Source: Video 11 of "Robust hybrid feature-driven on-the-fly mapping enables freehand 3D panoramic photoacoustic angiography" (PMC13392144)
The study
The authors image blood vessels with a handheld scanner. A 532 nm pulsed laser is absorbed by haemoglobin, and the resulting ultrasound is reconstructed as 3D volumes (scanning range 2 × 1 mm, 10 volumes per second). Software (PAATAM) estimates the probe's position and orientation from the images alone and places each volume in a common 3D map. They test it on phantoms, live rodents and human lip.

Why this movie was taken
It is one of the freehand tests in live, anaesthetised BALB/c mice, here across abdominal organs. Left: the incoming 10 Hz image sequence (labelled PAM sequence). Right: the tracking and mapping display. Brighter colour should mean stronger photoacoustic signal; the colour scale is not stated. Red and green lines are coordinate axes; the labels scanner_init and scanner_mapped presumably mark the starting and current estimated scanner poses. Top right: photograph with the scanned area outlined by a dashed line. The clock runs from 0 to 7.53 s. No scale bar is visible.

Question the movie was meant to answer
What vessel map does the software produce during a freehand sweep across organs, and how well do successive volumes fit together?

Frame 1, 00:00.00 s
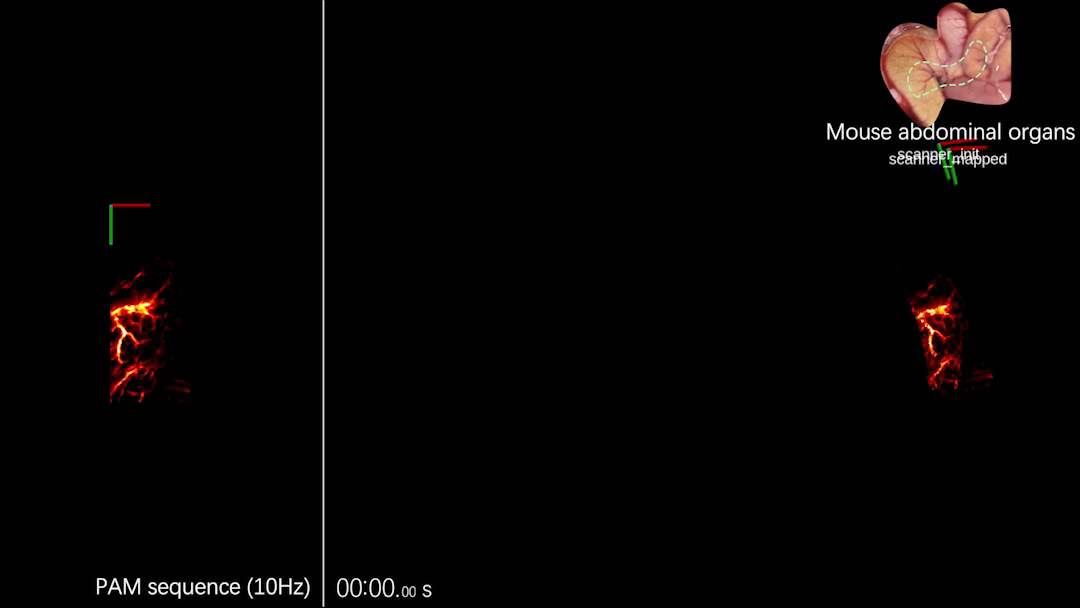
The system is the blood supply to the surface of a living mouse's abdominal organs. In gut-type organs generally, mesenteric arteries and veins run onto the wall and branch into smaller vessels and capillary networks that feed muscle and mucosa and carry absorbed nutrients away. The photograph shows dark vessels spreading over a yellowish, rounded organ, probably stomach or caecum, beside pinker tissue, probably bowel; the outlined area crosses from one to the other. Haemoglobin packed in red cells supplies the contrast, so the signal reports where blood absorbs light. Oxygenated and deoxygenated haemoglobin absorb similarly near 532 nm, so it does not separate arteries from veins or measure flow.

The sweep tests whether vessel branches shared by successive volumes are enough to join them across soft organs, which breathing, heartbeat and gut contractions can shift or deform even under anaesthesia.

At time zero only one small patch of the bed has been sampled. A strongly absorbing trunk crosses it, a thinner vessel below forks, and another runs obliquely near the far end, with fainter branches between. One side of this first volume holds only faint streaks, probably because the rounded wall curves out of range there. The map holds the same patch, tilted, and the two poses nearly coincide. Beyond the patch the tissue is unscanned, not bloodless, and fit between volumes cannot yet be judged.

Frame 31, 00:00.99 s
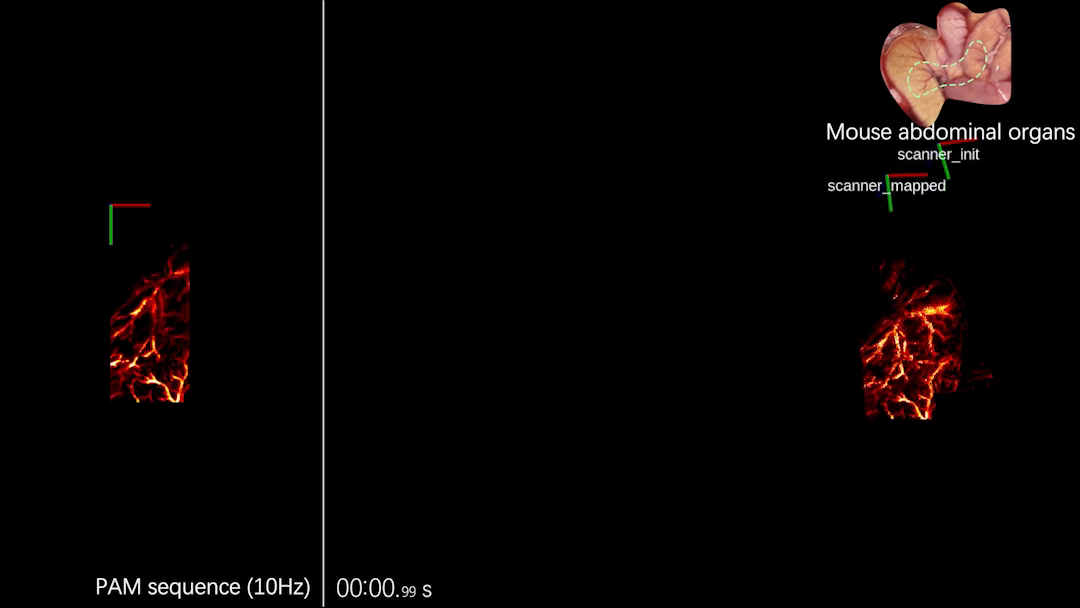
The vessel bed itself probably hardly changed in this second, since vessels do not grow or branch that fast. The probe has moved along it and revealed a branching tree. The bright trunk continues beyond the first patch to a junction where several vessels fan out, dividing again toward a finer network. Such trees spread blood over an organ wall or collect it, depending on whether they are arterial or venous, which the signal cannot tell.

The familiar trunk slides across the live volume for about 0.6 s, fast at first and then more slowly. The sweep then turns, without a clear halt, along the branches, and a new forked vessel enters at the far end by about 0.9 s with a thinner hooked vessel beside it. The trunk's brightest stretch leaves the live view and the rest dims, but it stays bright in the map, so the change more likely reflects probe position or focus than lost blood.

In the map, the trunk and fan join without obvious doubling: the two close, parallel branches of the fan are already separate in single live volumes. Tissue motion has therefore not visibly disrupted alignment so far, although small misfits or smooth drift could still be hidden.

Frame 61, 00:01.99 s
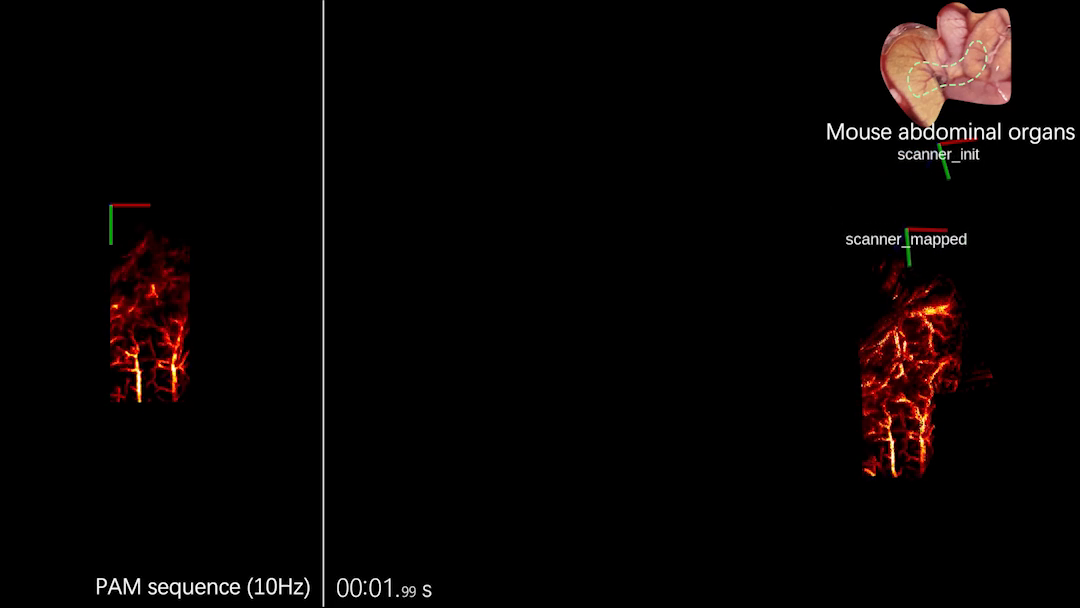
The blood supply changes layout along the organ wall: beyond the branching fan, two strongly absorbing vessels run nearly parallel, with finer vessels branching off and apparently bridging the gap. The right-hand vessel continues the fork seen earlier. The left-hand one continues the thinner hooked vessel that entered beside that fork; its upper end bends toward the fork's near arm, though no join is visible. They could therefore be two branches feeding or draining neighbouring strips of wall, although a paired artery and vein remains possible. The cross-links may be true anastomoses, which in gut walls generally keep tissue perfused if one route is blocked, or vessels overlapping in depth.

The sweep advances, pauses briefly near 1.7 s, then resumes, extending both vessels. The older fan dims in the live volume, and its left branches fade somewhat in the map, probably because weaker later views are blended in.

Both vessels join the map without a step. The right one looks grainier and slightly thickened, which may reflect small tissue motion or misfit, though nothing clearly doubles.

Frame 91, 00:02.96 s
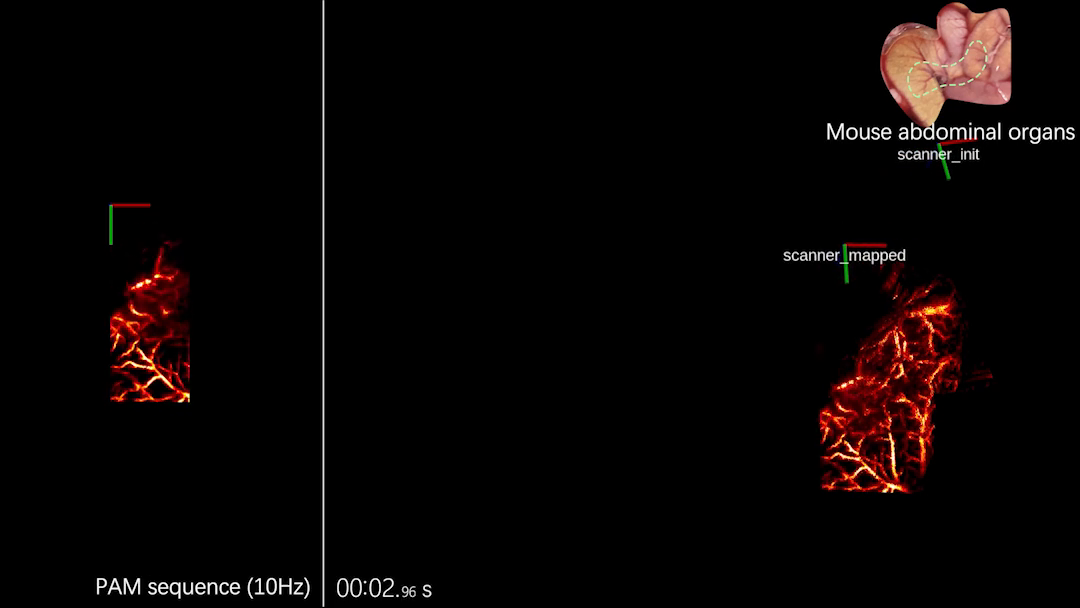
The left-hand parallel vessel now proves to be one limb of a larger tree. It runs into a strongly absorbing node, where an oblique vessel also joins, carrying side branches that fork repeatedly into the neighbouring wall. The node is probably where a larger vessel distributes blood to this strip, or where veins gather it. This makes "branch of a shared tree" more likely for the left-hand vessel, but the right-hand one does not clearly reach the node, so an artery-vein pairing remains possible.

The probe reaches the node by about 2.3 s, nearly stalls around 2.5 to 2.7 s, then moves sideways along the oblique tree. A beaded, bright segment enters farther back, perhaps a vessel dipping in and out of focus or lying on a fold.

The node stays single in the map, and the oblique branches, grainy at first, become continuous as volumes accumulate. This suggests good local fit despite the turn, though slow drift remains untested.

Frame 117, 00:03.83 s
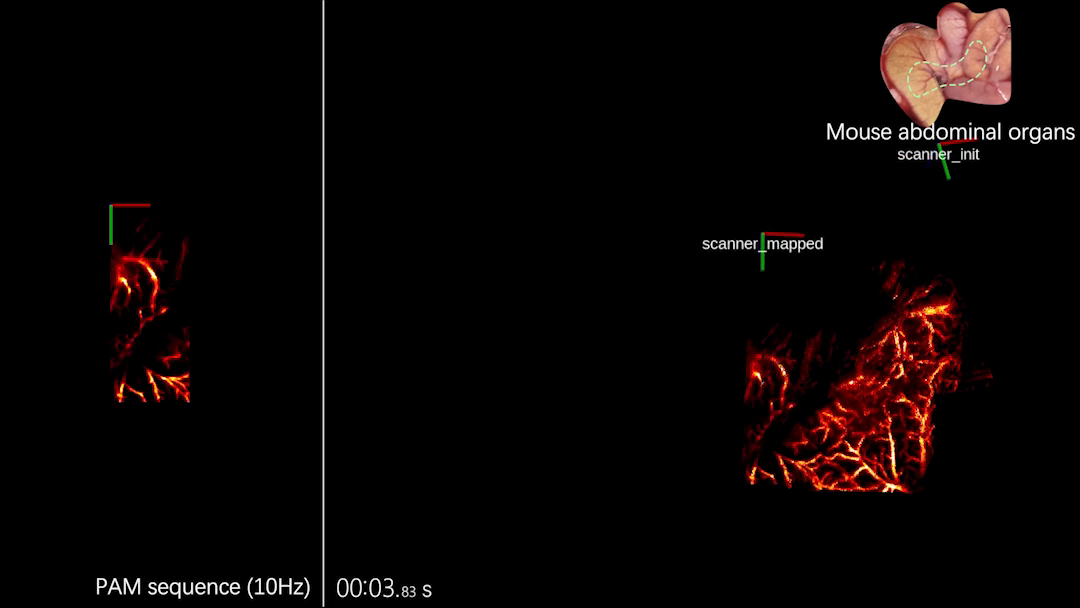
The dense tree gives way to a different vessel pattern. Its oblique branches end in a spray of finer ones, then comes a band of weak signal, and beyond it a strongly absorbing vessel bends into an arch with a short vessel inside the curve. In the 3D rendering of this same map the band lies in a dip between two convex surfaces, so it is probably a groove between two organs or bowel loops, and its weak signal need not mean little blood. The arch might be a vessel arcade or one wrapping a rounded surface. A faint, broken line runs from its foot toward the fine branches and may link the two beds.

The probe sweeps sideways steadily throughout, at about 1.2 mm/s if the narrow side of the live volume is 1 mm. The arch appears as a short segment near 3.5 s and lengthens as it enters view, not by growing. The beaded segment dims as the probe leaves it, supporting a focus effect.

The map spans the band without obvious doubling. Each volume overlaps the one before by nearly nine-tenths, so the fine branches and the arch are seen together while the band is crossed. The older tree looks grainier, so small misfits are possible.

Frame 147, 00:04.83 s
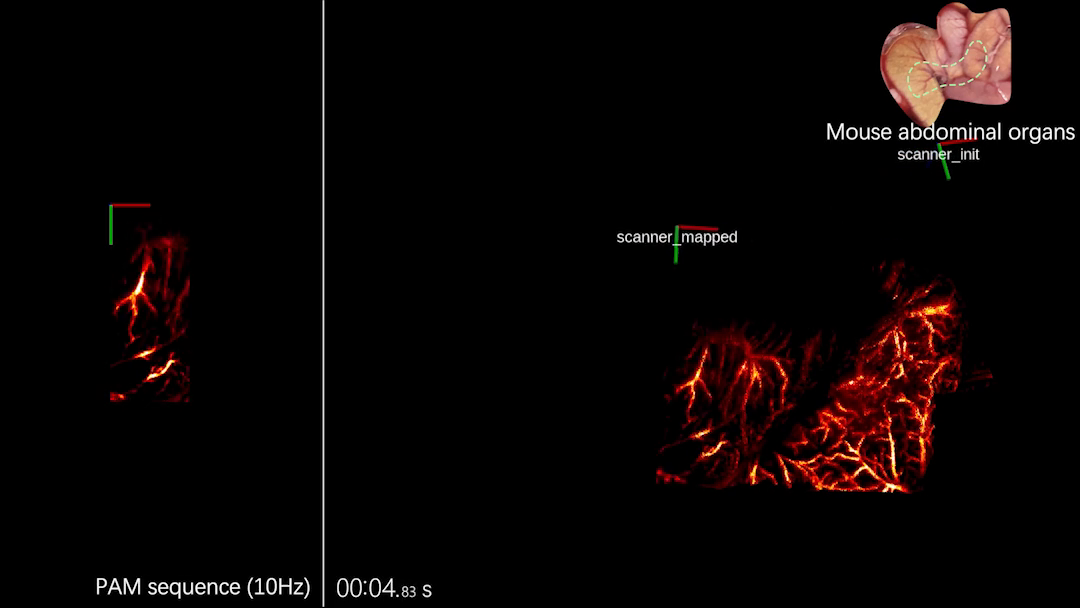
The vessels beyond the weak band form repeated tufts rather than one continuous tree. The "arch" now looks less like an arcade: it is the outer limb of a tuft whose branches spread from a shared hub and run down the wall. Farther along, a second trunk splits into several thinner branches. In intestine generally, vessels reach the wall along its mesenteric border and branch around it at intervals, so this layout fits the probable bowel, though the organ is not identified. The hubs' hazy upper ends may be where vessels dive or the wall curves away.

The probe sweeps sideways steadily, exposing the first hub by about 4.1 s and the second trunk from about 4.5 s. Short, bright oblique vessels below run across the tufts' direction, perhaps on another fold or layer.

One long tuft branch descends toward the earlier fine branches, making a link more plausible but unproven. Both tufts enter the map without clear doubling, even as the older branches leave the live view; slow drift is still untested.

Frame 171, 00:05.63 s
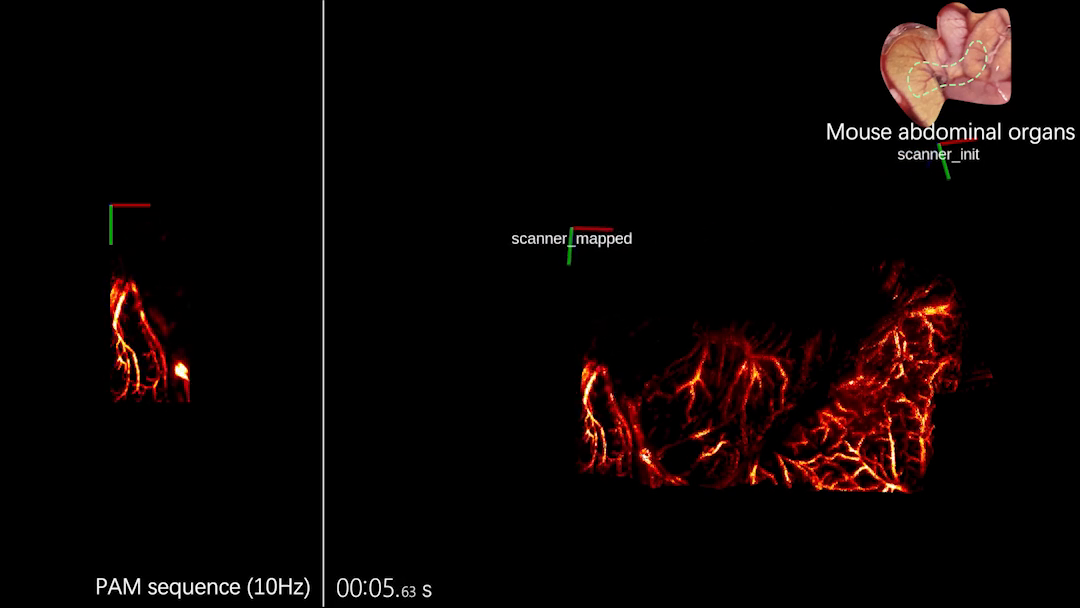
The tufted bed gives way to long vessels running lengthwise, of two kinds. First comes a hazy, closely packed bundle, probably a larger supply or drainage route such as mesenteric vessels or an artery and vein side by side. In the 3D rendering of this same map it lies deep in a groove between two convex surfaces. Next to it a sharper vessel with short side twigs rises to a bend, from which a strongly absorbing vessel turns back down and divides into slender, roughly parallel branches; these two share one apex and probably serve the next stretch of wall.

The probe sweeps sideways steadily. The second trunk leaves the live view around 5.2 s as the bundle enters, and the bend appears from about 5.5 s. Thin curved vessels link the short oblique segments toward the bundle's base, so these segments may be its branches rather than a separate layer. There a vessel segment that looked unremarkable at 5.1 to 5.2 s becomes a very bright, compact spot from about 5.3 s as it crosses the field. Viewing angle or focus is the likelier cause, for instance at a junction or a vessel turning in depth. The photograph shows a dark knot between the organs at about the matching place, which favours a blood-filled structure already there over fresh bleeding, though bleeding cannot be excluded.

The bundle joins the map without obvious doubling, although shared detail is sparse around 5.2 to 5.4 s. Parallel vessels constrain lengthwise slip poorly, so small misfits there could go unnoticed.

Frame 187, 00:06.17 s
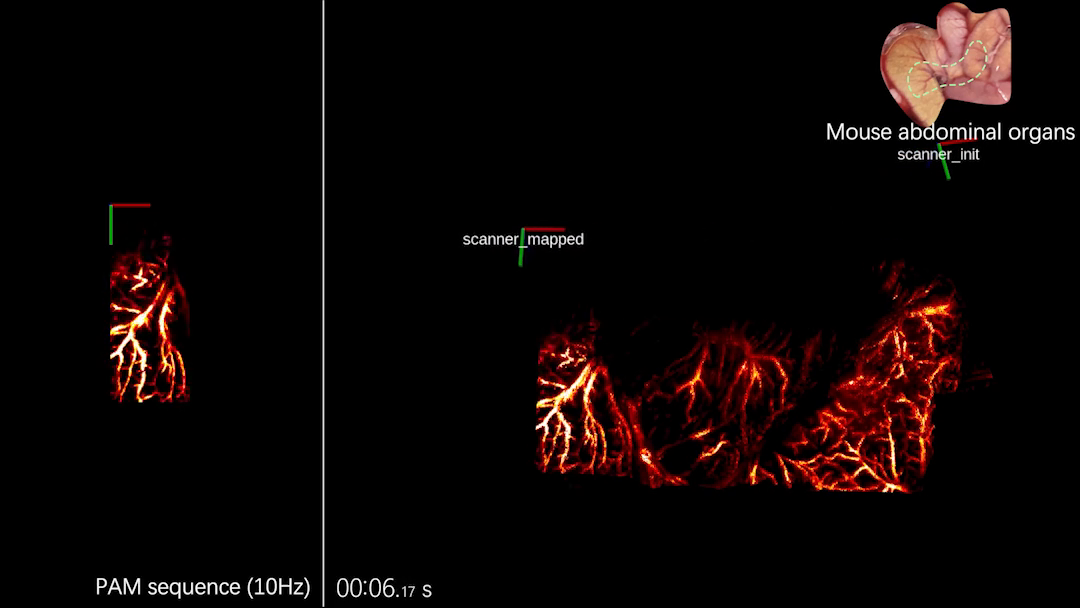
The bent vessel and its twig-bearing partner prove to be limbs of a dense, strongly absorbing tree, separate from the hazy bundle in the groove. From their shared apex, a thick oblique limb gives off side branches that fork again and run down the wall beside the slender vessels seen earlier. This repeats the hub-and-branch layout of the earlier tufts, with denser branching, and probably spreads blood over, or collects it from, a broad strip of wall. Its stronger signal could mean wider vessels or simply better focus and illumination, and the brightest limbs reach the top of the display range. Short, curled vessels above the apex may belong to a fold or another layer.

The probe keeps sweeping sideways at much the same pace as before, exposing the side branches progressively. The very bright spot leaves the live view by about 5.9 s without visible spreading, so bleeding remains unsupported but not excluded.

The apex and slender branches stay single in the map, and this richer branching should constrain lengthwise slip better than the parallel vessels did.

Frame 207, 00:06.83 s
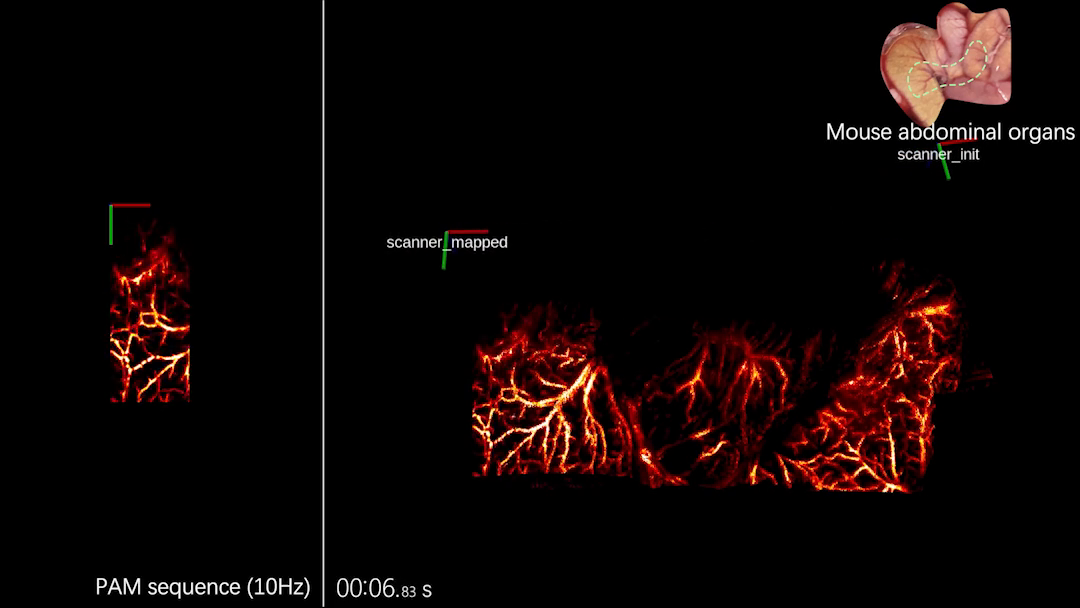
The dense tree's outer branches now run into a mesh: several meet cross-links and enclose polygonal loops, including one small, nearly complete ring, and a beaded vessel running down the wall joins this mesh at the newest edge. Loops of this kind suggest anastomoses between neighbouring branches, which in gut walls generally let blood reroute when contraction compresses one path. Vessels crossing at different depths could look similar, and no flow is measured here. The earlier tufts showed few such loops, so this may be a different stretch of wall, or simply one in better focus.

The probe sweeps sideways fairly steadily, and the loops come into view from about 6.6 s. The curled vessels above the apex prove to be part of a hazy, irregular row continuing along the upper edge, probably a fold or a curving margin of the wall.

The main limb stays single in the map as it leaves the live view, and its branches continue into the mesh without a step, so local fit looks good. Drift remains untested without a return to earlier tissue.

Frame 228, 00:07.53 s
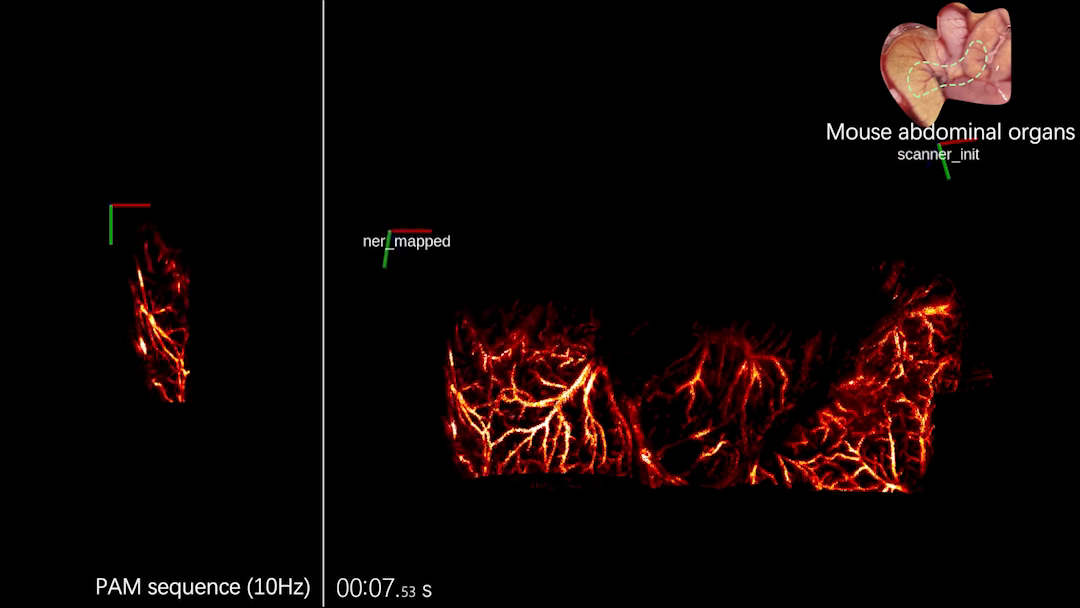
The outer branches of the dense tree meet a second fan of vessels at the edge of the scanned wall. Two or three slender, closely spaced vessels spread from a node near that edge and converge on the beaded vessel from the last note, which joins the mesh. The beaded vessel now looks like two strands running side by side, some of the fan's vessels cross as they reach it, and an outer branch of the dense tree meets it just below. The strands might be an artery with its vein or two branches. The mesh is therefore probably where two neighbouring vascular territories meet, a place where gut walls generally have anastomoses, although overlap in depth remains possible.

The probe keeps moving sideways and slows at the end. From about 7.2 s the live volume's leading side empties along a slanting line, with short, strongly absorbing segments beside it. The outline in the photograph ends well inside the yellowish organ, so if the sweep ended there the convex wall probably falls out of range here, rather than ending, with vessels running over the curve; the void does not show bloodless tissue.

The fan joins the map without clear doubling, since its strands are also separate in single live volumes, and the ring persists after leaving the live view. The sweep ends with a coherent map and good local fit, but it never revisits its start, so accumulated drift cannot be judged.

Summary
Haemoglobin in red cells reveals the surface vessels of a living mouse's abdominal organs, which branch to supply or drain the organ walls. Absorption does not separate arteries from veins or measure flow. The vessels probably changed little in 7.5 s; most apparent change comes from the moving probe.

From 0 to 2 s, the sweep follows a trunk into a branching fan and two nearly parallel vessels. By about 2.3 s one of these reaches a node shared with an oblique, forking tree. From about 2.7 s the probe moves sideways at a nearly constant 1.2 mm/s (taking the narrow side of the volume as 1 mm), across that tree and a weak band, then over tufts that branch from hubs (3.5–4.8 s). A lengthwise bundle follows at about 5.0–5.6 s, then a dense tree (from about 5.3 s), whose outer branches form a mesh with loops (from 6.6 s). By 7.53 s the mesh meets a second fan where the wall probably curves out of range. The 3D rendering of the same map shows three convex surfaces, with the weak band and the bundle in the two grooves between them, so the probe probably crosses more than one organ.

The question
The software produces one continuous map of distinct vessel territories, and successive volumes fit together well locally. The movie answers the question partly.

Vessels extend without a step at 1.99 s, the node stays single through the turn at 2.96 s, and the tree's apex and branches stay single at 6.17 s. During the sideways sweep each volume overlaps the last by nearly nine-tenths, and vessel shifts summed from the live volumes give about the same sideways travel, nearly 6 mm, as the map. Single volumes match the finished map closely from 3.3 to 5.9 s, including the weak band and the sparse stretch at 5.2–5.4 s, where lengthwise slip is still poorly constrained. They match less well in the first 1.5 s, where later, weaker views dim the fan. Graininess in older vessels allows small misfits. The sweep never returns to its start and shows no independent position record, so accumulated drift and absolute accuracy remain untested.

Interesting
First, vessel layout changes sharply along the sweep, from separate tufts (4.83 s) to a dense tree (6.17 s). This probably marks a change of organ: a groove lies between them, and the map's shape and the position of its very bright spot roughly match the photograph's outline and dark knot, which would put the dense tree on the yellowish organ. The difference is clear, its cause less so, because focus also varies. Labelling the organs and rescanning each at matched focus, followed by histology, would test it.

Second, loops lie between the dense tree and the second fan (6.83–7.53 s). They may be anastomoses that let blood reroute between territories; such collaterals are known in the stomach wall (PMC6582142, PMC4706906), though this organ is not identified. I am moderately confident, since overlap in depth could mimic them. Depth-resolved views would test for true junctions; briefly clamping one feeding vessel while measuring flow would test rerouting.

Third, paired or bundled vessels recur (1.99, 5.63 and 7.53 s). They may be arteries running beside veins, but my confidence is low, since the first pair could be sister branches. Adding a second wavelength to estimate oxygen saturation, with Doppler for flow direction, would distinguish these.

